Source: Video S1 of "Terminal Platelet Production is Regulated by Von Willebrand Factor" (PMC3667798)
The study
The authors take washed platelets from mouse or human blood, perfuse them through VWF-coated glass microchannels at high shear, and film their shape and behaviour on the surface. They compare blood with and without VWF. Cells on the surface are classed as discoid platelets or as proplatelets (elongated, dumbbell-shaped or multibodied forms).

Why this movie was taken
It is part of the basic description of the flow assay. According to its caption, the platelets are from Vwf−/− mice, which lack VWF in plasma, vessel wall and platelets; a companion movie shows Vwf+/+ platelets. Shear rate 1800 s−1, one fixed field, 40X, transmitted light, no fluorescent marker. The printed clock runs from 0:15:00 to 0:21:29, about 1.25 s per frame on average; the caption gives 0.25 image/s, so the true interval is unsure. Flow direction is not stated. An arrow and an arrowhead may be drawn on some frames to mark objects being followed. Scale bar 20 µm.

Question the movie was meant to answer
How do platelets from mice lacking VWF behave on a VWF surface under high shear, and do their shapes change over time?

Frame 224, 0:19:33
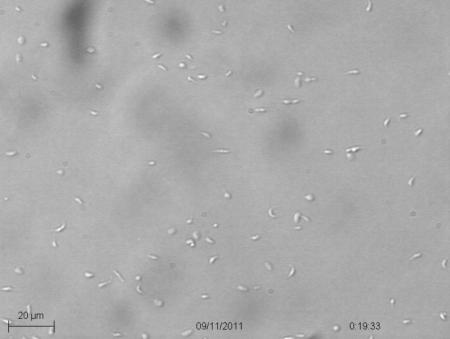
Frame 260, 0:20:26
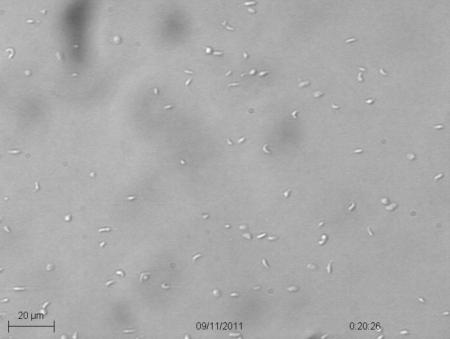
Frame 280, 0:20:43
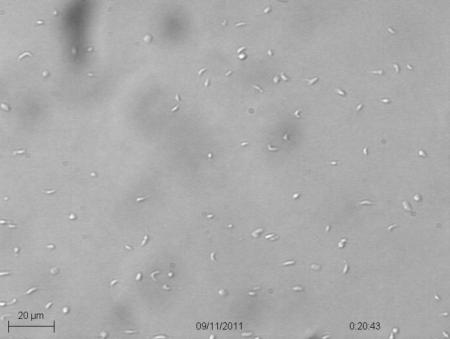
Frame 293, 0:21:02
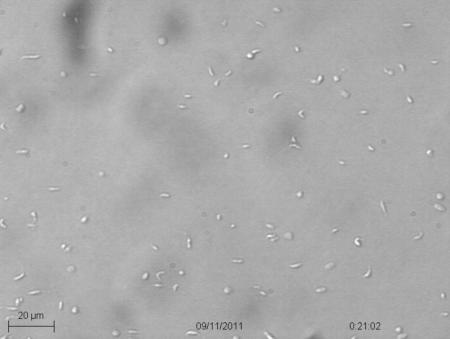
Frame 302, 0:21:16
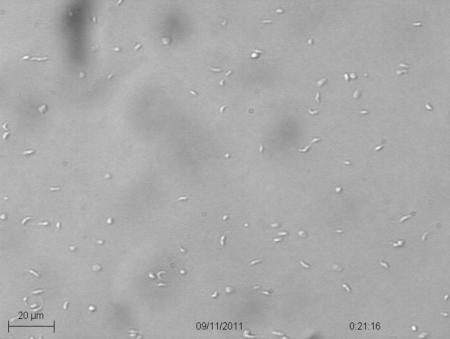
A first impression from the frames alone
A cell wraps around an obstacle and keeps the curve after the obstacle has gone. Seen: a straight slender cell swings crosswise and wraps the compact platelet at about 0:19:39. The compact one slides out downstream by about 0:20:37, yet the wrapped cell stays a C for tens of seconds with an empty hollow, creeping only a few µm. Simple drag would be expected to straighten or reorient a passive flexible rod held at one point. Inference: either both arms are bound, or the microtubule bundle has taken or already had a preferred curve. Shape memory would be new and relevant, because known proplatelet-disc interconversion involves microtubule coiling.

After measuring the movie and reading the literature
Slender platelet stays bent after its obstacle leaves
One thin platelet bends round a small compact one and stays C-shaped for over half a minute after it leaves, but other thin platelets in the same flow bend the same way with no obstacle when they are held back, so flow drag on a cell held near its middle explains it better than shape memory.

Shape memory needs a flow stop, contact imaging or a microtubule drug to test, and this movie has none; cause is therefore inferred. The event itself, one cell, is real. Flow runs left to right. A slender cell about 5 µm long arrives crosswise just upstream of a small compact platelet. At frame 226 it is straight (chord/contour 0.98); by frame 238 it is wrapped round the compact cell (0.79). The compact cell leaves downstream at frames 262-272, and the slender cell stays a C with an empty hollow until another cell strikes it at about 304. Frames 272-279 are frozen repeats and carry no information. By the printed clock the empty C lasts roughly 35-45 s.

The interpretation fails on its premise. Drag straightens a flexible rod held at one end; held near its middle, the rod folds with its arms trailing. After the obstacle leaves, the opening faces downstream in 33 of 33 measurements. The C does not open, though I withdraw the claim that it tightens: chord ratio falls, but so does traced contour, and bend depth is nearly constant.

Other thin cells are the control. Of 31 detections of curved cells other than this one, only 1 has another cell's centre within 7 px of the hollow. Curved cells are slow (median 0.27 px/frame), straight crosswise cells fast (2.1, n=8); 18 of 22 slow crosswise detections are bent. Four followed cells changed curve without an obstacle, and one reversed it; they were chosen because they curved. Of 21 other narrow curved tracks, 15 open downstream (p=0.039).

Against my reading: 6 of those 21 do not open downstream, one stationary crosswise cell stays straight for several frames, the index cell never straightens, and another free cell also stays bent for long. Detections repeat the same cells. In the human movie about 7 of 9 visibly thin curved cells open downstream by eye; the wild-type movie gave none curved of 49.

Best explanation: a flexible cell held near its middle, first by the compact cell and then probably by VWF bonds, folded by drag (about 80%). Bonds along both arms may contribute; memory is about 7%.

The source paper does not mention the wrap, but shows curved proplatelets (Figs 1A, 2D, 7B) and describes one that folds and unfolds. Figs 3 and 5 do not bear on it. Megakaryocytes on VWF pillars are likewise anchored and shaped by shear. What is left as new is a single draped cell keeping its fold, a minor instance of known flexible behaviour. Interest is low.

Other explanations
(a) Both arms bound to the surface, fixing the C: about 10% as main cause. For: GPIb-VWF bonds are multiple and reversible; slow cells are the bent ones, which binding would also give. Against: it creeps about 7 µm while open. May contribute. Untested.
(b) Microtubule bundle with preset or acquired curve: about 7%. For: crescent tubulin bundles in Vwf-/- cells under flow (Fig 2D); the index C persists with nearly constant bend depth. Against: the index cell was straight at 226; 4 other cells change curve without an obstacle, one of them reversing it; bending tracks slow motion. Untested by drug.
(c) Compact cell still attached to the upper arm and pulling: about 3%. For: it sits at the arm tip at 266-270 and is nearer again at 264 than at 263. Against: the C persists after it has moved away.
(d) Imaging artefact: under 2% for the event. Frozen frames lengthen the count only at 272-279; relief shading makes discs look curved, and the count affected was discarded.

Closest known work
Nearest, opened: PMC3667798 (source): same cells and flow; curved proplatelets, and folding then unfolding during translocation. Left as new: one cell draping round another and keeping the fold, and the link of bending with slow motion and downstream opening.
PMC4761988 (opened by passages): megakaryocytes caught on VWF-coated pillars translocate to the downstream side and elongate under shear. Same: anchor plus drag shapes a VWF-bound cell. Differs: megakaryocytes, fixed pillars, no C left after an obstacle goes.
PMC5860797 (opened by passages): model of marginal-band coiling; notes overall-bent platelets in electron micrographs. Differs: activation-driven, not flow-held.
PMC7614665 (opened by passages): preplatelet maturation with tubulin bundle twisting; no flow bending or curve memory in passages read.
PMC6053307 (abstract only): isolated microtubules bend elastically and soften at high strain.

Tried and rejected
First population count (tracks in a check: main 33 of 46 downstream, V3 100 of 120) rejected: galleries showed many round discs and doublets whose shading mimics a curve, especially in V3. A narrow-width filter and gallery replaced it for the main movie; the filtered V3 set still held many discs, so only visibly thin cells were read by eye. My earlier claim that the C tightens after the obstacle leaves was withdrawn: the ratio falls, but traced contour falls too and bend depth is nearly constant. Index traces at 239-261 not used. Automatic following failed at 243-247 (reversing cell) and 234-238 (neighbour); those frames rest on image strips. Searches in checks gave no closer match.

